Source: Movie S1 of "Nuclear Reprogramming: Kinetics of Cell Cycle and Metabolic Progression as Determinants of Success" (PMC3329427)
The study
The authors compare mouse embryos cloned by nuclear transfer (NT) of cumulus cell nuclei into oocytes with control embryos fertilised by intracytoplasmic sperm injection (ICSI). They use live imaging to time the cleavage divisions and follow development up to the blastocyst stage, and also examine gene expression and amino acid metabolism.

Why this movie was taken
It is one of the initial bright-field time-lapse attempts, made before the authors' later imaging protocol. NT and ICSI embryos share one field of view: the 14 embryos at top left are ICSI; the others are presumably NT. Transmitted light only, with no fluorescent marker. The mouse strain for this recording is not stated. A clock in seconds is printed at top left; it starts at 0 and appears to end near 281,856 s (about 78 h; the small print is hard to read). There are 214 frames, so roughly 22 min apart if that reading is right. No scale bar is given.

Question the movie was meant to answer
How does each group of embryos, NT and ICSI, develop under these bright-field imaging conditions, and does their development differ?

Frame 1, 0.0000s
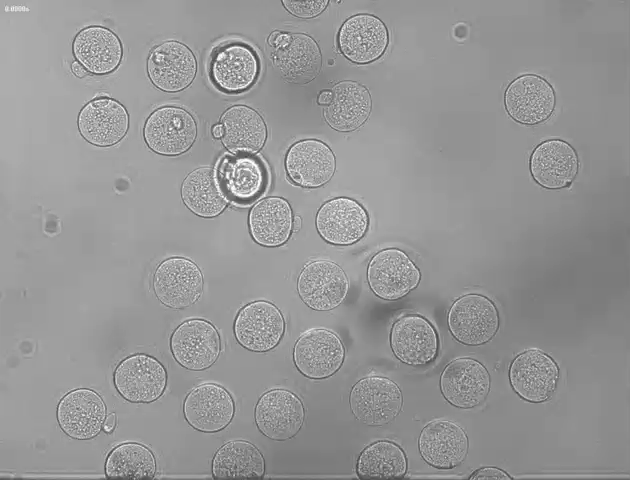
These are one-cell mouse embryos at the start of preimplantation development, each a single large cell still running mostly on proteins and mRNA stored by the oocyte. In ICSI, an injected sperm supplies the paternal genome and the activated egg completes meiosis II, expelling a second polar body. In NT, the egg's chromosomes are replaced by a cumulus nucleus, and the ooplasm must reprogram that somatic chromatin. Mouse NT protocols usually block polar-body extrusion during activation so the donor genome stays diploid. Both kinds should then replicate DNA, cleave without growing, activate the embryonic genome around the two-cell stage, compact into a morula and form a blastocyst. Sharing one dish tests whether clones keep pace with fertilised embryos and whether either tolerates repeated illumination.

No embryo has cleaved yet: each is one round cell with granular cytoplasm. Several ICSI embryos carry a small polar body at the edge or overlying the cell, consistent with completed meiosis, whereas most presumed NT embryos show none, which fits suppressed extrusion. Pronuclei cannot be identified with confidence, so cell-cycle stage is uncertain. Two strongly refractile cells in the ICSI group may be degenerating, or simply lie at another focal height; whether they cleave should help decide.

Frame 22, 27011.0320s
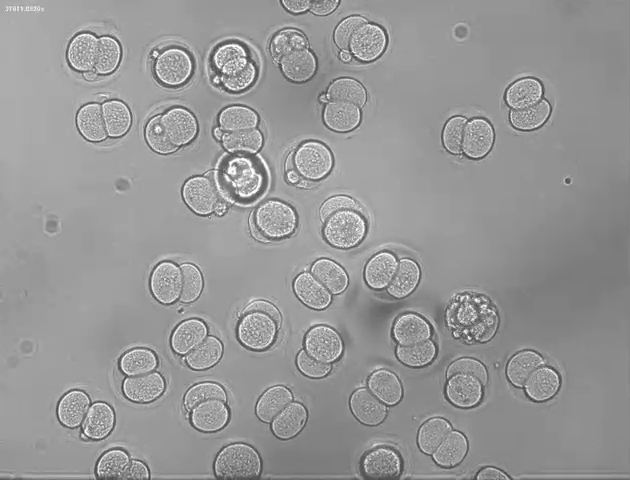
The embryos complete their first mitosis in this interval: a contractile furrow splits each large cell into two blastomeres without growth, and the zona keeps the pair together. All stay one-celled for the first 5.5 h. Most ICSI embryos then cleave at 5.5–7 h, with one straggler at 9 h. Presumed NT embryos follow at 7–9 h, most of them within a single 30-minute step, so the cell cycles began nearly together in each group. Small central spots, probably nucleoli in pronuclei, faded in several ICSI embryos beforehand, which fits nuclear envelope breakdown.

The presumed NT embryos run slightly later but are no less synchronous. A lag this small may only reflect different activation times, so reprogramming has not blocked this division, which in mouse relies largely on maternal stores. One presumed NT cell at the lower edge does not furrow.

Another broke into a mass of vesicles at about 3 h, before cleaving, so it has died; the cause is unclear. Both refractile ICSI embryos divide with the rest, so both are viable, and their strong contrast probably comes from lying at another focal height.

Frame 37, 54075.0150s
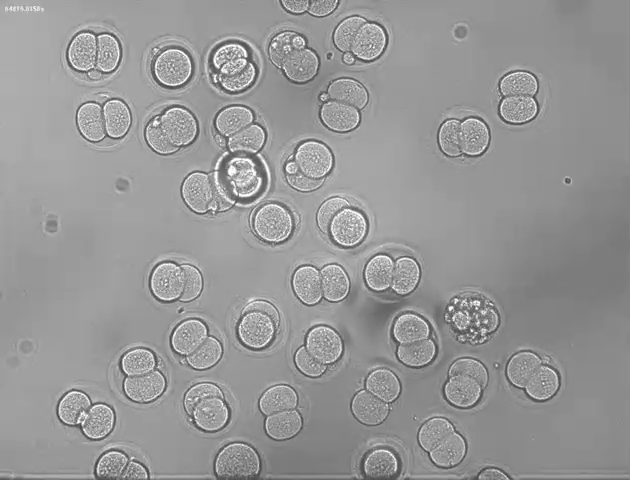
The embryos are in the long second cell cycle, and none visibly enters a second cleavage in these 7.5 hours. This is not arrest yet: in mouse the two-cell stage typically lasts most of a day, largely in G2. During it the embryo destroys maternal mRNA and makes its major switch to its own transcription. That switch is invisible in bright field, but it should test NT embryos harder than the first division did, because the donor chromatin must now express embryonic genes.

Blastomeres in both groups stay smooth, rounded and unequivocally separate, well before compaction; some pairs shift or rotate inside the zona. One ICSI pair has turned until its second blastomere is almost hidden, so other apparently single cells may also be stacked pairs.

Another ICSI embryo carries several rounded bodies over one blastomere. They lie where its large polar bodies sat before cleavage and gather into a few discrete bodies while the cell beneath keeps a smooth edge, so they are probably polar-body remains rather than a fragmenting blastomere. The vesiculated NT embryo does not recover. Apart from this, the two groups still look alike.

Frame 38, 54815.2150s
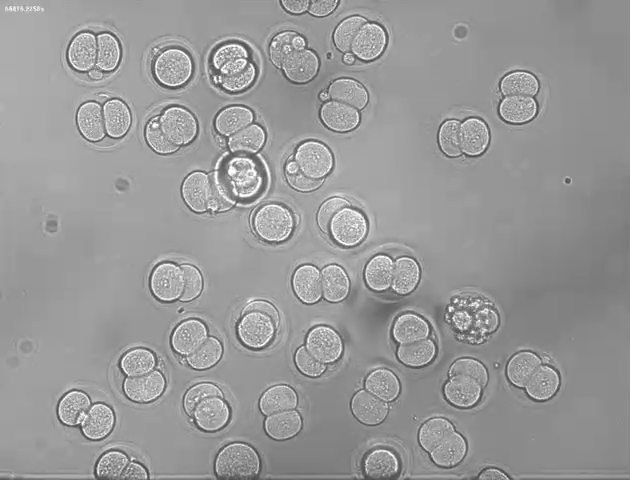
The two-cell embryos remain in interphase: over this half hour neither ICSI nor presumed NT blastomeres divide, round up or begin a furrow. Several presumed NT blastomeres still hold a small cluster of central spots, probably nucleoli inside an intact nucleus, which would place them before nuclear envelope breakdown. The spots shift slightly between frames, so a single look cannot show whether nucleolar structure is changing. A pause this short, within a cycle lasting most of a day, says nothing about arrest or about a difference between the groups.

The dead NT embryo changes most, as it has done for hours: small vesicles shuffle around two larger rounded bodies that were already there and keep their places. With its cortex and cytoskeleton probably no longer holding the contents in order, loose membrane fragments can drift. Its intact neighbours hold their shape, so the disruption is specific to that embryo.

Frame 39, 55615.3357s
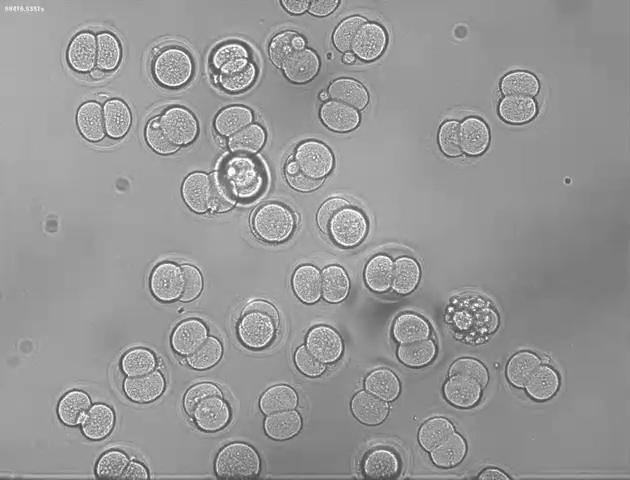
The two-cell embryos are still in their second cell cycle: over this half hour no ICSI or presumed NT blastomere starts a furrow, and sister cells keep their smooth outlines and positions. Clustered spots remain in some presumed NT blastomeres, which fits nuclei still in interphase if these are nucleoli. The fine cytoplasmic grain shifts a little in many cells, as organelles and inclusions probably jostle, but not enough to show a cell-cycle step. Genome activation may be under way, but it cannot be seen here, and neither group is ahead.

The dead NT embryo keeps shuffling its small vesicles while both larger rounded bodies stay where they were, so nothing shows them fusing. The lower refractile ICSI embryo still has two lobes, so it appears to be waiting at two cells like its neighbours.

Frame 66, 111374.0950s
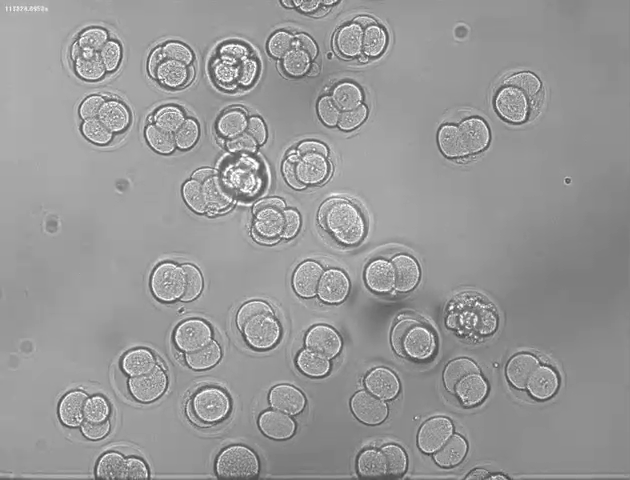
The two groups now diverge: the ICSI embryos pass through the second mitosis, while nearly all presumed NT embryos stay at two cells. The first ICSI blastomeres divide at 23.5 h, and all those fully in view have begun this division by 31.5 h. Their smaller cells show cleavage without growth, and some embryos display three cells, either because sisters divide asynchronously or because a fourth is hidden. Both refractile ICSI embryos divide again. Two ICSI embryos that looked single-celled now show several blastomeres, which supports stacked pairs, and the blastomere that lay under polar-body remains divides too.

Among NT embryos, only one near the lower-left edge gains a third cell. It does so at about 22 h, ahead of every ICSI embryo; its other blastomere ruffles an hour later but stays whole, perhaps a failed division. The others mostly remain smooth and intact roughly a day after first cleavage, although one at the far side develops fragments. Since the ICSI embryos progress in the same dish, illumination alone cannot explain the lag. Incomplete reprogramming may have impaired genome activation, or DNA damage or manipulation stress may hold G2. Arrest cannot yet be told from delay.

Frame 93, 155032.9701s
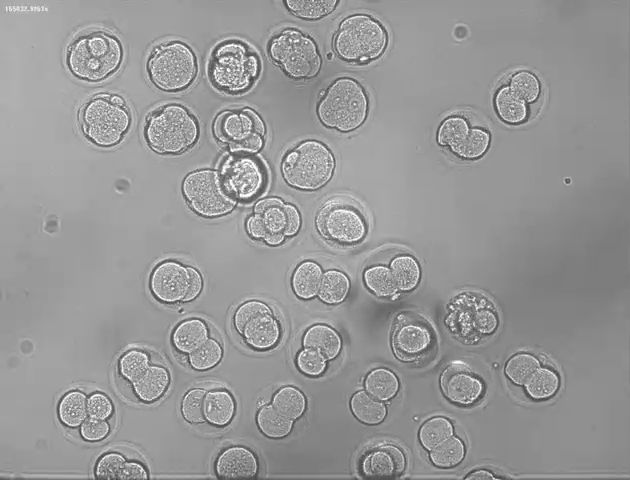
Most ICSI embryos now complete a third round of cleavage and compact. Separate round blastomeres multiply, then flatten together until their borders disappear beneath one smooth outline, often within a few hours of dividing. In mouse, E-cadherin adhesion and cortical actomyosin contraction drive this step, beginning the polarity that later separates trophectoderm from inner cell mass. It probably runs here too. The lower refractile embryo takes part: it divides into more, smaller cells at about 37 h and then draws together. The ICSI embryos are not synchronous: one just above it still shows about four distinct cells, and one just below it has divided late and stays uncompacted. Another compacted, then briefly regained a bulging cell, perhaps rounding for mitosis.

Nearly all presumed NT embryos remain at two cells, almost 40 h after first cleavage, and the three-celled one gains none. This now favours arrest over delay. Their mostly smooth membranes suggest a cell-cycle block without immediate death. One pair near the lower left slowly becomes angular and its border fades and returns, with no furrow in either cell, so cortical contraction and changing adhesion explain it better than failed cytokinesis; others shrink or fragment. Defective genome activation remains likely, though NT-specific sensitivity to light or medium could contribute.

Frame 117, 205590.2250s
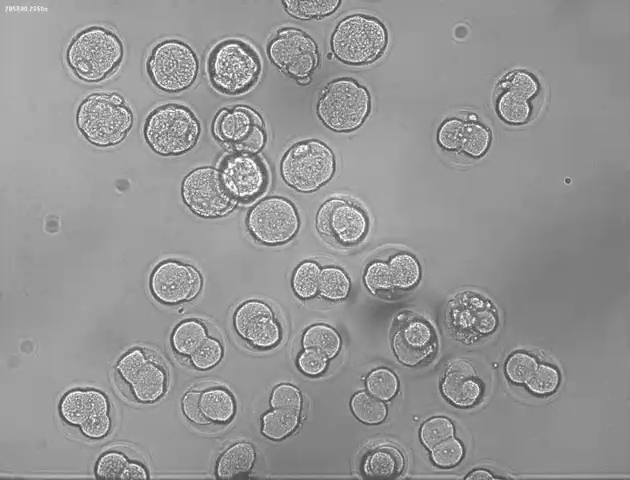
The ICSI embryos consolidate as morulae: cells pull tightly together and nearly fill the zona, but no blastocoel is clear yet. The late embryo below the lower refractile one shows the step best. Its distinct round blastomeres draw into a lobed mass within about 2 h, then become smooth over some 4 h more, as expected if adhesion and cortical contraction increase. Bulging cells in the upper-left embryo also rejoin the mass. One embryo still has about four distinct cells, and another carries a small extruded cell or fragment.

The presumed NT embryos gain no convincing extra blastomeres in these 12 h, strengthening the case for arrest. Yet the two upper cells of the three-celled embryo flatten together until their border nearly vanishes, and some two-cell pairs flatten too. In mouse, compaction can follow developmental time without the usual cell number, so this may be partial compaction; fusion or deterioration could look similar. Several others become angular or shed vesicles, probably declining.

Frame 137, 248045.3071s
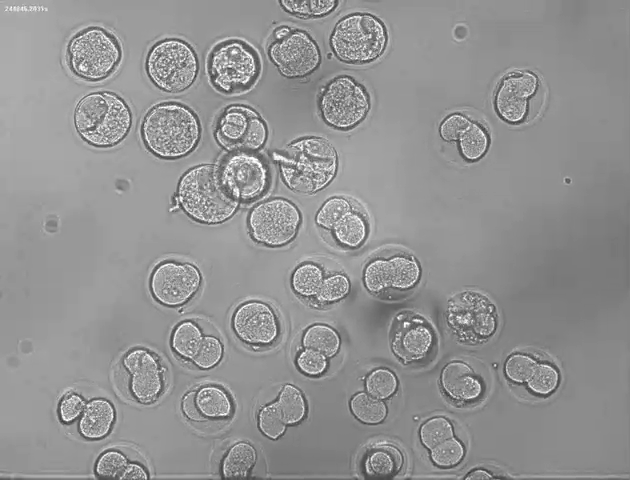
Several ICSI embryos now move from morula to blastocyst. Curved internal borders and clearer compartments appear from about 60 h in the earliest two and from about 65 h in several more, probably as a sealed outer epithelium pumps sodium inward and water follows. In mouse, Na⁺/K⁺-ATPase, aquaporins and tight junctions drive this (PMC3617173), making trophectoderm function the likely new step. The lower refractile embryo joins them, gaining a pale centre inside a ring of cells. The two embryos flanking it expand against the zona, then push narrow projections through it. Pressure is probably forcing trophectoderm through a small gap, perhaps the hole left by sperm injection, so this is herniation, not complete hatching. Development remains uneven: one ICSI embryo still has about four cells, and others stay solid or ambiguous.

No presumed NT embryo forms a convincing cavity. Two pairs near the ICSI group flatten into almost single smooth masses, which fits compaction without cleavage, although fusion remains possible. The former three-celled embryo merges into two lobes, blebs abruptly, then separates into two unequal bodies; this suggests failed division or decline, not progress.

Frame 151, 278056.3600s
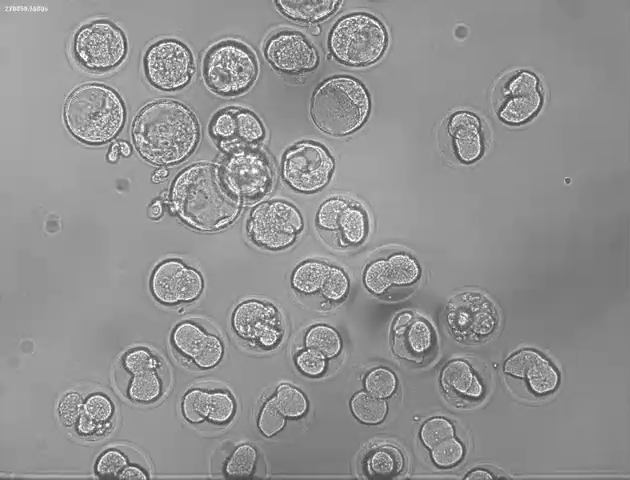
The ICSI embryos now become working blastocysts: trophectoderm pumping outpaces leakage, so cavities expand and several embryos stretch their zonae thin. The embryo upper right of the lower refractile one shows this best, going from a solid morula to one large cavity with a cell-rich crescent, probably inner cell mass plus trophectoderm, in about 3 h. Cavities also collapse and refill. The embryo just right of the refractile one withdraws its projection as it shrinks, re-expands, then shrinks again, probably through leaking junctions; this supports herniation, not hatching. Elsewhere small bodies bud outside the zona, perhaps pinched-off trophectoderm. The four-celled embryo still does not progress, and the embryo below the refractile one remains largely solid.

No presumed NT embryo forms a cavity. One flattened pair separates again into two lobes, arguing against fusion there, while the other breaks up. The former three-celled embryo loses one body to apparent lysis, and the other then fragments. Arrest is giving way to decline in some clones.

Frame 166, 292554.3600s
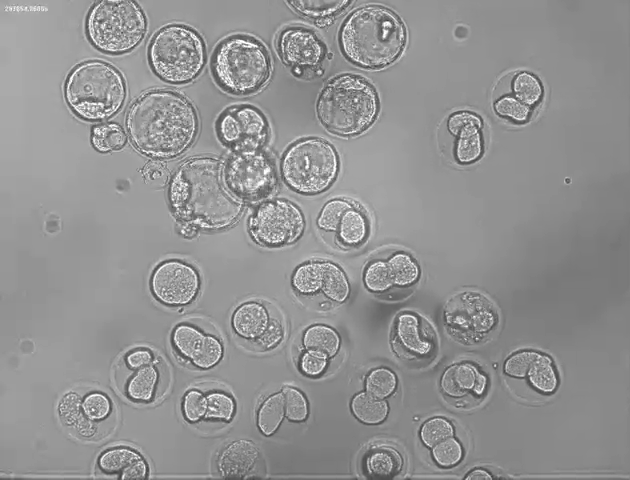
ICSI blastocysts keep pumping fluid. Over these 7.5 h, several in the upper rows enlarge and round up against thinning zonae, and the embryo right of the lower refractile one opens from a folded interior into a full sphere. The large crescent-bearing blastocyst above it stays full, then folds into a cobbled ball near the end and starts to refill. The small bodies outside two zonae swell into thin-walled vesicles. One later shrinks to debris, while another stays rounded with cells inside, which supports trophectoderm capable of moving fluid rather than inert fragments. The embryo below the refractile one bulges into separate lobes, then smooths within about an hour, perhaps mitotic rounding followed by re-compaction. Progress is not universal: one upper embryo contracts and sheds beads, and the four-celled one stays stalled.

Presumed NT embryos still form no cavity. The pair that had separated merges again into one smooth sphere, so its adhesion is reversible or it has now fused. Others decline: the lower-edge cell that never cleaved turns from compact to a pale granular disc, probably lysis, while neighbours lose a sister cell or become angular.

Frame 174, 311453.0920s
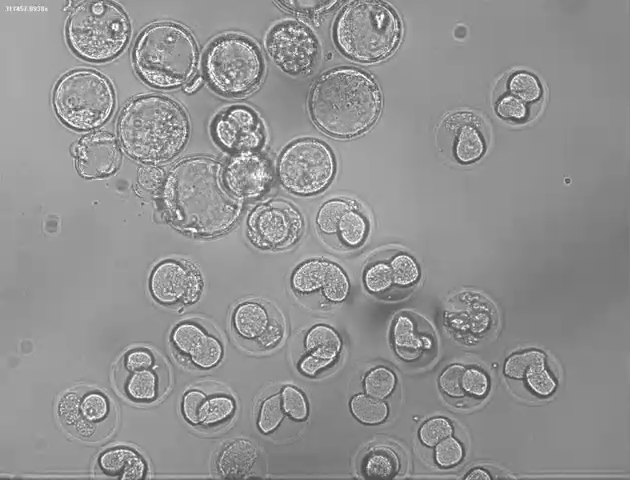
The ICSI trophectoderm keeps moving fluid inward, and now also breaches another zona. Over 4 h, the second embryo of the top row opens a clear cavity above a crescent of cells and pushes out a narrow projection that lengthens over several frames, probably squeezed through a weak point by blastocoel pressure. The lower refractile embryo also gains a lump beside its right-hand neighbour; the lump shares its out-of-focus contrast, so it is probably this embryo's own herniation. The herniated tissue at the far left swells from a compact lobed body into a large thin-walled vesicle. The other body, which I described as shrinking to debris, re-swells, so it still holds living, probably fluid-transporting cells. The upper embryo that had contracted and shed beads refills its zona as a cobbled sphere. The embryo below the refractile one now shows a round core inside a paler rim, either late cavitation or outer-cell breakdown.

Presumed NT embryos only decline. In the pair that had merged, one half turns granular, probably lysing, while the other stays smooth; this favours reversible adhesion over fusion. Within the same hours, a blastomere of one right-hand pair does likewise.

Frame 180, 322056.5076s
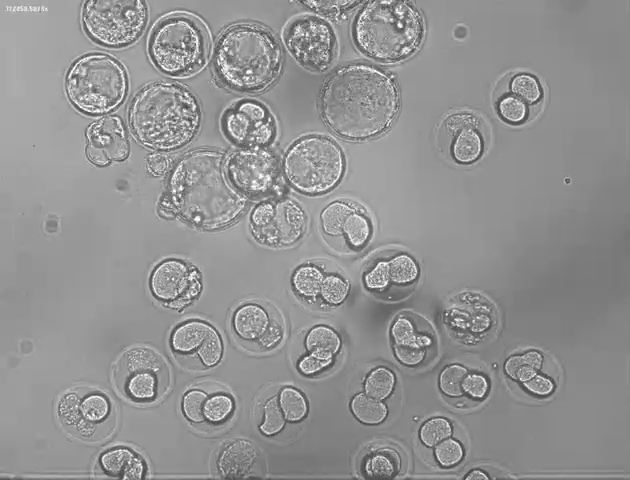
The ICSI trophectoderm keeps pumping, but its seal fails intermittently. The second embryo of the top row first holds its large cavity while the herniated tip thins to strands. It then collapses within one frame interval and stays shrunken inside its zona, its projection no longer visible; fluid probably escaped through torn tissue or opened junctions. Its right-hand neighbour expands, as does the large blastocyst below the row's right half. The embryo right of the lower refractile one contracts into a cobbled ball and re-expands by the next frame, so such leaks can reseal within half an hour. The far-left herniated vesicle shrinks, refills, then folds again. In the embryo below the refractile one, the round core becomes two unequal lobes in a pale interior, weakening my late-cavitation reading in favour of breakdown.

Presumed NT embryos show no normal cleavage. One lower-left pair abruptly loses its upper blastomere to probable lysis. Another flattened pair separates into two lobes and sheds vesicles, while the far-right pair gains a small extra body, probably a fragment or overlap. Other blastomeres turn angular, so cortical movement continues despite arrest.

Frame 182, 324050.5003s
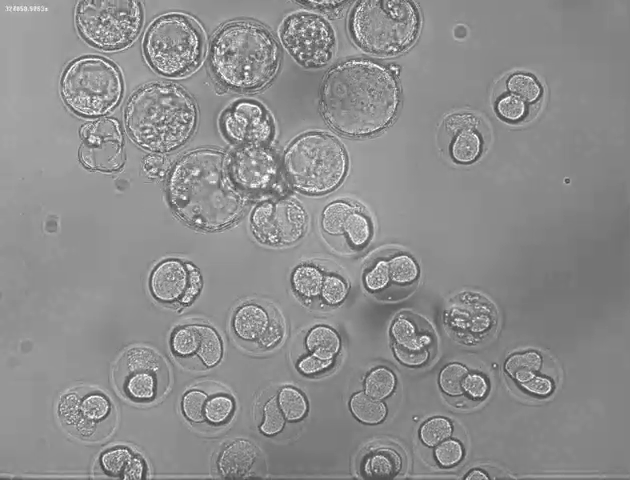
The ICSI trophectoderm is repairing its seals and refilling over about an hour. The second embryo of the top row, which had collapsed, swells by nearly a tenth in diameter but still leaves a gap inside its zona, so it is holding fluid again and complete rupture is unlikely. The far-left herniated vesicle refills too: its folded lobes open into a smooth, thin-walled lower chamber, as expected if its cells still pump ions and draw in water. The blastocyst left of the lower refractile embryo loses its visible projection while its main cavity stays full; the tissue probably retracted, though rotation could hide it. A small bead stands out more at the zona of the large upper-right blastocyst, perhaps an early herniation.

Presumed NT embryos gain no normal cleavage or cavity. One flattened lower-left pair quickly regains a border as one cell rounds up, again favouring reversible adhesion over fusion. The far-right pair's extra body becomes less distinct, which fits overlap or a fragment better than a new blastomere.

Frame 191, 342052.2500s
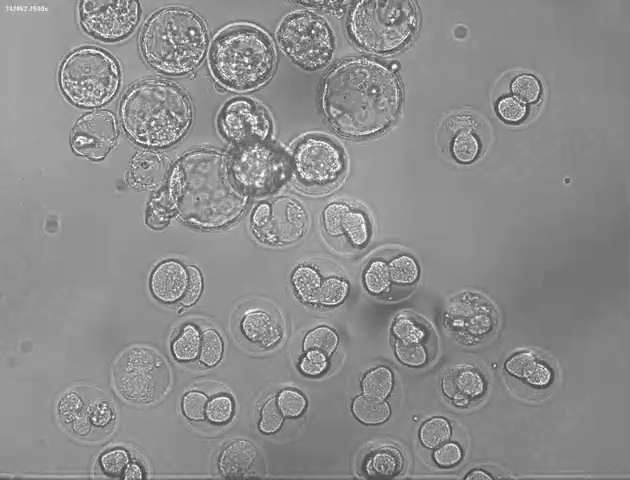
The ICSI trophectoderm alternates between leaking and refilling over these 4.5 h. The blastocyst right of the lower refractile embryo stays full until late, then contracts, partly refills and contracts further; its zona shrinks with it, probably recoiling elastically as fluid escapes. The third top-row embryo also contracts within one frame interval, while its left neighbour expands to fill its zona. The blastocyst left of the refractile embryo pushes out a beaded projection again while its cavity stays full, so its zona opening persists and the earlier loss could have been retraction or rotation. The far-left vesicle collapses and reswells, and the small body beside it swells around a cellular core, as living trophectoderm would. The embryo below the refractile one, by contrast, almost stops moving, its pale contents unchanged, so it has probably died.

Decline speeds up among presumed NT embryos. Near the lower left, one lost its last smooth blastomere, probably to lysis, and another vesiculated. A third blebbed violently, then condensed into a smaller body, suggesting dying cortical contraction. Another blastomere lost its lobes and flattened smoothly against its sister, so some cells remain active without cleaving.

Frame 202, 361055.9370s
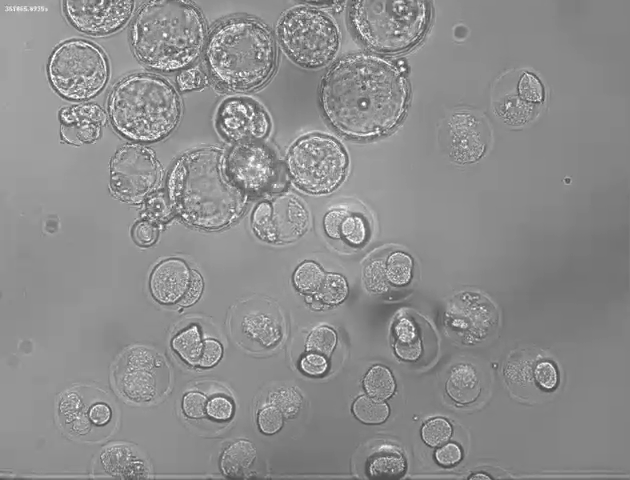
Membrane failure now spreads through the arrested presumed NT embryos. Over 5.5 h, at least six lose a smooth, sharply bounded blastomere to a pale granular mass, probably lysis: ions and water enter and the cell swells. The two upper-right embryos and two near the lower edge do so late. Sisters often fail separately: the far-right pair keeps one intact cell beside its collapsed partner, so death is largely cell by cell, although all share the medium. One flattened pair blebs, then rounds up and sheds vesicles. None cleaves or cavitates.

ICSI trophectoderm still pumps. The blastocyst right of the lower refractile embryo refills, contracts and refills again, so its last collapse was reversible too. The third top-row embryo opens a clearer cavity, while tissue grows steadily between it and its left neighbour, probably a new herniation from one of them. The upper embryo that once shed beads swells to fill its zona, perhaps cavitating late. The far-left vesicle swells, collapses and refolds, while the body below it inflates into a thin-walled sac. The beaded projection rounds into a terminal vesicle, as trapped trophectoderm could.

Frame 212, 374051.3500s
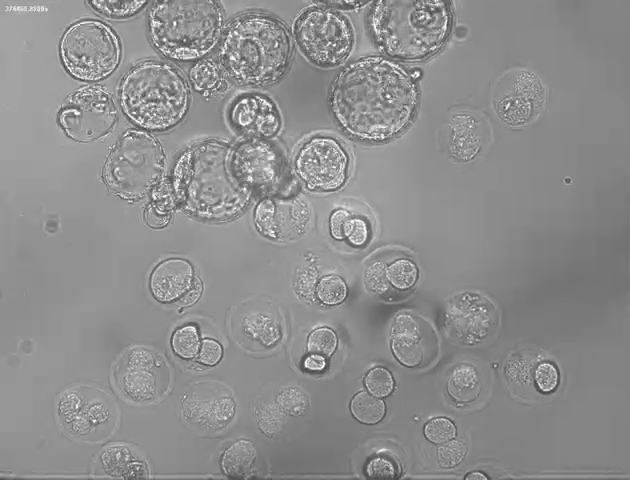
Plasma membrane failure keeps spreading through the arrested presumed NT embryos: over 5 h, at least six more lose a smooth blastomere to a pale granular mass. One pair near the middle shows the sequence: a clear, thin-walled bleb balloons from one cell, and half an hour later that cell is granular debris while its sister stays sharp. Weakened cortical attachment probably lets fluid push the membrane out until it ruptures. One lower-left pair loses its two cells 2.5 h apart, and the upper-right embryo loses its last smooth cell, so lysis still runs cell by cell. A few two-celled pairs remain intact, but none cleaves.

ICSI trophectoderm still transports fluid. The folded far-left tissue inflates into a broad thin-walled sac and largely holds it, and the herniated body below it also enlarges, with one brief shrinkage. The blastocyst right of the lower refractile embryo stays full, collapses into a lobed ball, then partly refills, again a reversible leak. The upper embryo that once shed beads shows a paler centre, which fits late cavitation. The large upper-right blastocyst stays expanded.

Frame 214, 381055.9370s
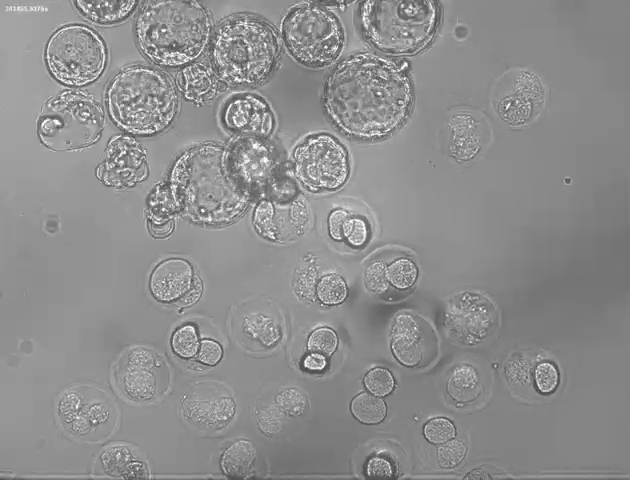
The ICSI trophectoderm is still cycling between leaking and refilling as the recording ends. The lower of the two herniated bodies at the left holds its fluid until the final step, then collapses within half an hour into a lobed cluster, probably because a cell junction opened or the wall tore. The far-left sac above it stays inflated, so the two leak independently. The embryo right of the lower refractile one swells slightly toward its zona, though its interior stays cobbled. The bead on the large upper-right blastocyst persists, which supports a small herniation.

Among presumed NT embryos, a sharply bounded cell at the lower edge becomes pale and granular in the last step, probably by lysis; most others hold still and none cleaves.

Overall, most ICSI embryos tolerated these conditions well enough to cavitate, whereas nearly all presumed NT embryos arrested at two cells and many later lysed. Failed genome activation remains plausible. Without unimaged NT controls here, though, an intrinsic cloning defect cannot be separated from greater sensitivity to light or culture.

